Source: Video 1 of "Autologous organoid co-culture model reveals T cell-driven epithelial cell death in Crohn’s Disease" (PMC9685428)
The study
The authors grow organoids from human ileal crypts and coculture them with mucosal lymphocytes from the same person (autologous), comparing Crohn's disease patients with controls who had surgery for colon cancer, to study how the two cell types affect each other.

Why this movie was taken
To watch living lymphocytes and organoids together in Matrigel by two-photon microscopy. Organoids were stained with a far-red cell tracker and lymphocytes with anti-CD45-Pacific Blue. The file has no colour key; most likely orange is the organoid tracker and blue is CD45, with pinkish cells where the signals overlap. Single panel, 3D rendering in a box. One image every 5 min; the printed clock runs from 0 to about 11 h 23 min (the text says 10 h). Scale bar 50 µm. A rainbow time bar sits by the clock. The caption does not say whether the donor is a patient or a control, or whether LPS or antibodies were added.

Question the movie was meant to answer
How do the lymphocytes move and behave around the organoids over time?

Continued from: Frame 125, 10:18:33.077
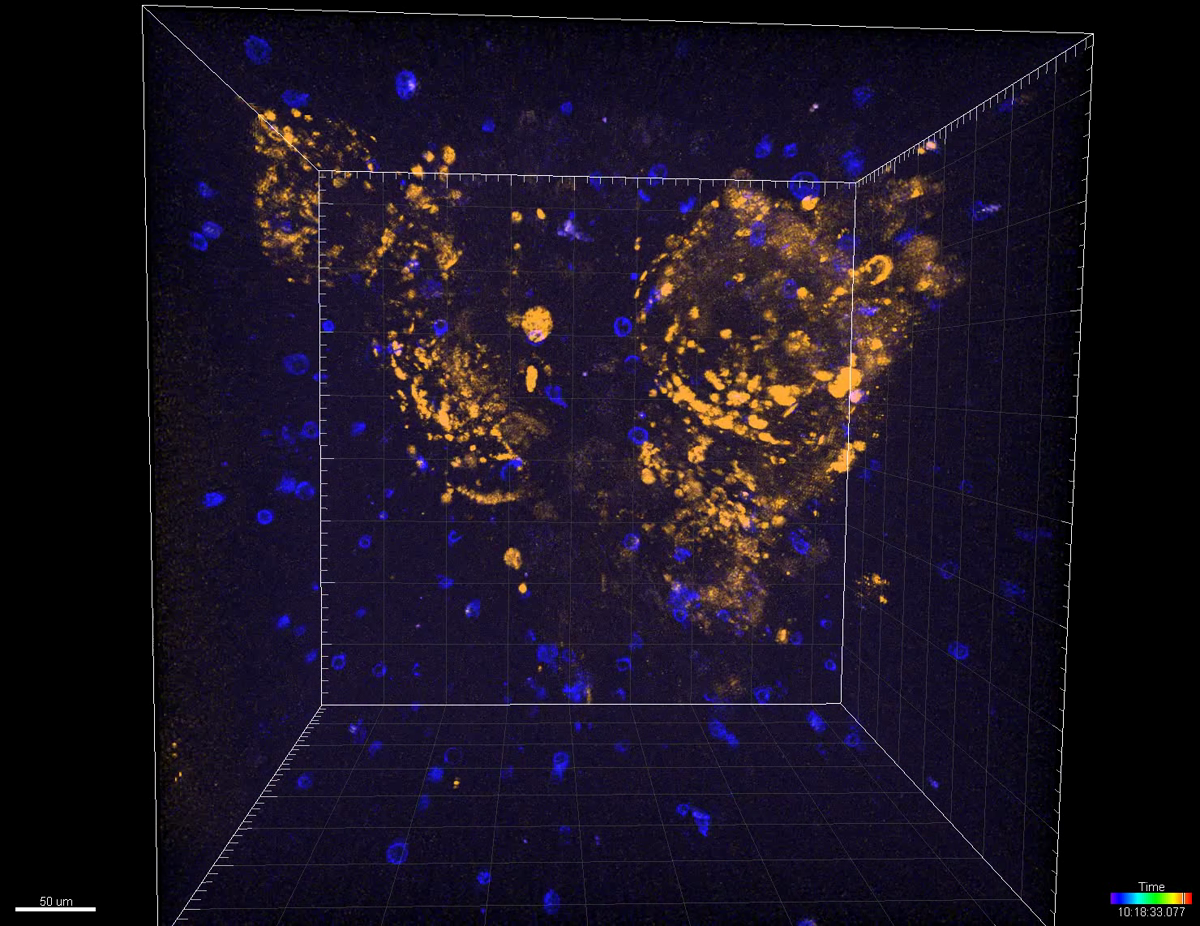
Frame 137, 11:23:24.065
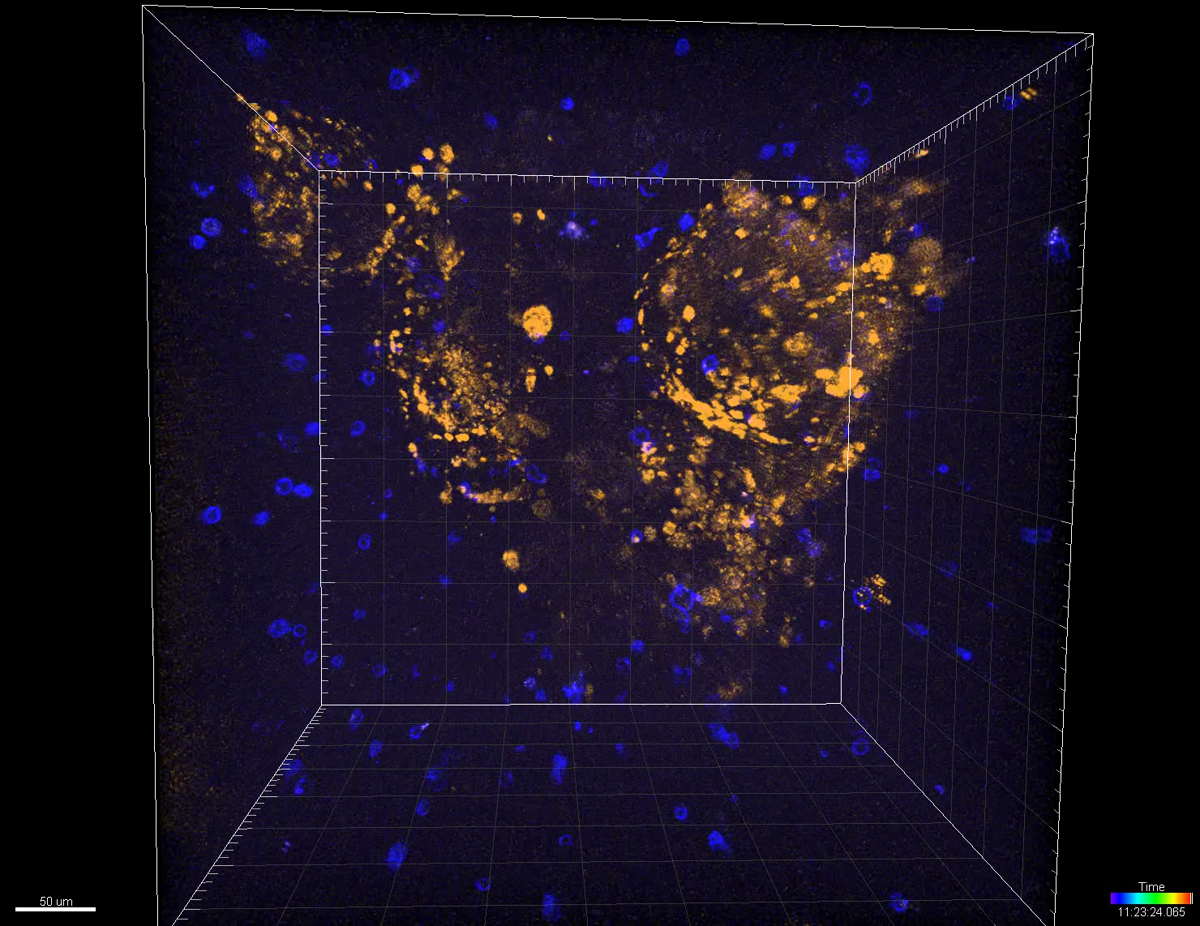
Leukocytes keep searching, lingering and leaving along the epithelium to the end. The clearest journey is a CD45-positive cell over the large organoid: from about 10 h 58 min it moves across the organoid's face to the lower wall, covering roughly 70 µm in 15 minutes while changing shape, then pauses there for the last two images. This is probably one amoeboid cell crawling over or within the organoid; its depth is unknown, so entry is not shown.

A CD45-ringed cell appears beside the fragments beyond the lower tip at about 10 h 48 min and stays for over 30 minutes, with tracker spots overlapping it; the fragments persist, so contact has not cleared them. The large upper-rim CD45 cell shows less CD45 after about 10 h 30 min but is still beside its tracker spot at the end, and the CD45-only ring on the gap-facing flank also holds its site, so some contacts last for hours.

The outer lobe's open tracker ring narrows and is a compact body by 11 h 23 min, and the upper-gap cell's branches shrink again. Both repeat earlier cycles, so slow depth drift is likelier than cell contraction or branch retraction.

Detectable CD45-positive cells are now about half their starting number, and tracker-bright organoid area is below a third. Since both labels dim, fading explains at least part of this, and leukocyte loss cannot be measured. The main walls hold.

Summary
Human ileal organoids and CD45-positive mucosal leukocytes from the same donor share a Matrigel in which epithelium stays anchored while leukocytes move around it. At 0 h about 44% of the leukocytes in open gel also carry tracker; by 1 h 35 min about 11% do, so "double-positive" was mostly a passing state. Roughly half to two thirds of CD45-positive sites stay occupied over each interval of half an hour to an hour and a half, while the other cells crawl. Some stays last hours: a cell beneath the bright round body until about 5 h 15 min, a pair in the gap for at least 6 h, and cells on the large organoid's gap-facing flank and upper rim until the end. The cell over the large organoid breaks into faint pieces at about 1 h 55 min, perhaps dying. Motile leukocytes carry tracker-positive loads through the gel and sometimes leave them behind. All signal is lost at 3 h 19 min and back by 3 h 24 min, an acquisition lapse. The main walls hold. The outer lobe's ring opens and closes about every 1 h 55 min, probably through depth drift.

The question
The movie answers it partly. Leukocytes search the gel, pause at organoid edges and often leave, without a mass move onto the epithelium: they are still scattered at 3 h 24 min, 7 h 29 min and 11 h 23 min. Fast cells cover some 15–25 µm in 5 min in projection (2 h 15 min to 2 h 30 min; 10 h 58 min to 11 h 13 min). Entry is unproven, because the projection hides depth; in mouse cocultures, intraepithelial lymphocytes do crawl within organoids, helped by CD103 [PMC8152227]. CD45 does not separate lymphocytes from myeloid cells. Detectable CD45-positive cells about halve, but both labels fade, so survival cannot be judged. With donor and treatment unknown, the movie cannot show a disease effect.

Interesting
1. Leukocytes lose tracker signal by 1 h 35 min, while dim organoid tracker falls by only about a fifth. They may export dye through transporters such as ABCB1, or leak it; bleaching of weak signal or spectral overlap could contribute. Loss is clear, cause uncertain. Test with single-stain controls, a viability dye and a transporter inhibitor.

2. Crawling CD45-positive cells haul tracker-positive loads, often at their rear (2 h 15 min; 4 h 10 min; 6 h 40 min; 8 h to 8 h 54 min), and some leave the load lying in the gel. This could be debris stuck to the uropod or carried by phagocytes. Confidence is high for transport, moderate for release and low for mechanism. Test with pH-sensitive labelled epithelial debris, CD3, CD14 and CD11c staining, and single optical sections.

3. A branched CD45-positive cell in the upper gap stays near one site throughout, and could be a macrophage or dendritic cell. Its branches appear and vanish with the same period of nearly two hours as the outer lobe's ring, so real extension and retraction is doubtful. Confidence is moderate for persistence and low for branch movement. Test with finer depth steps and a fixed reference bead.

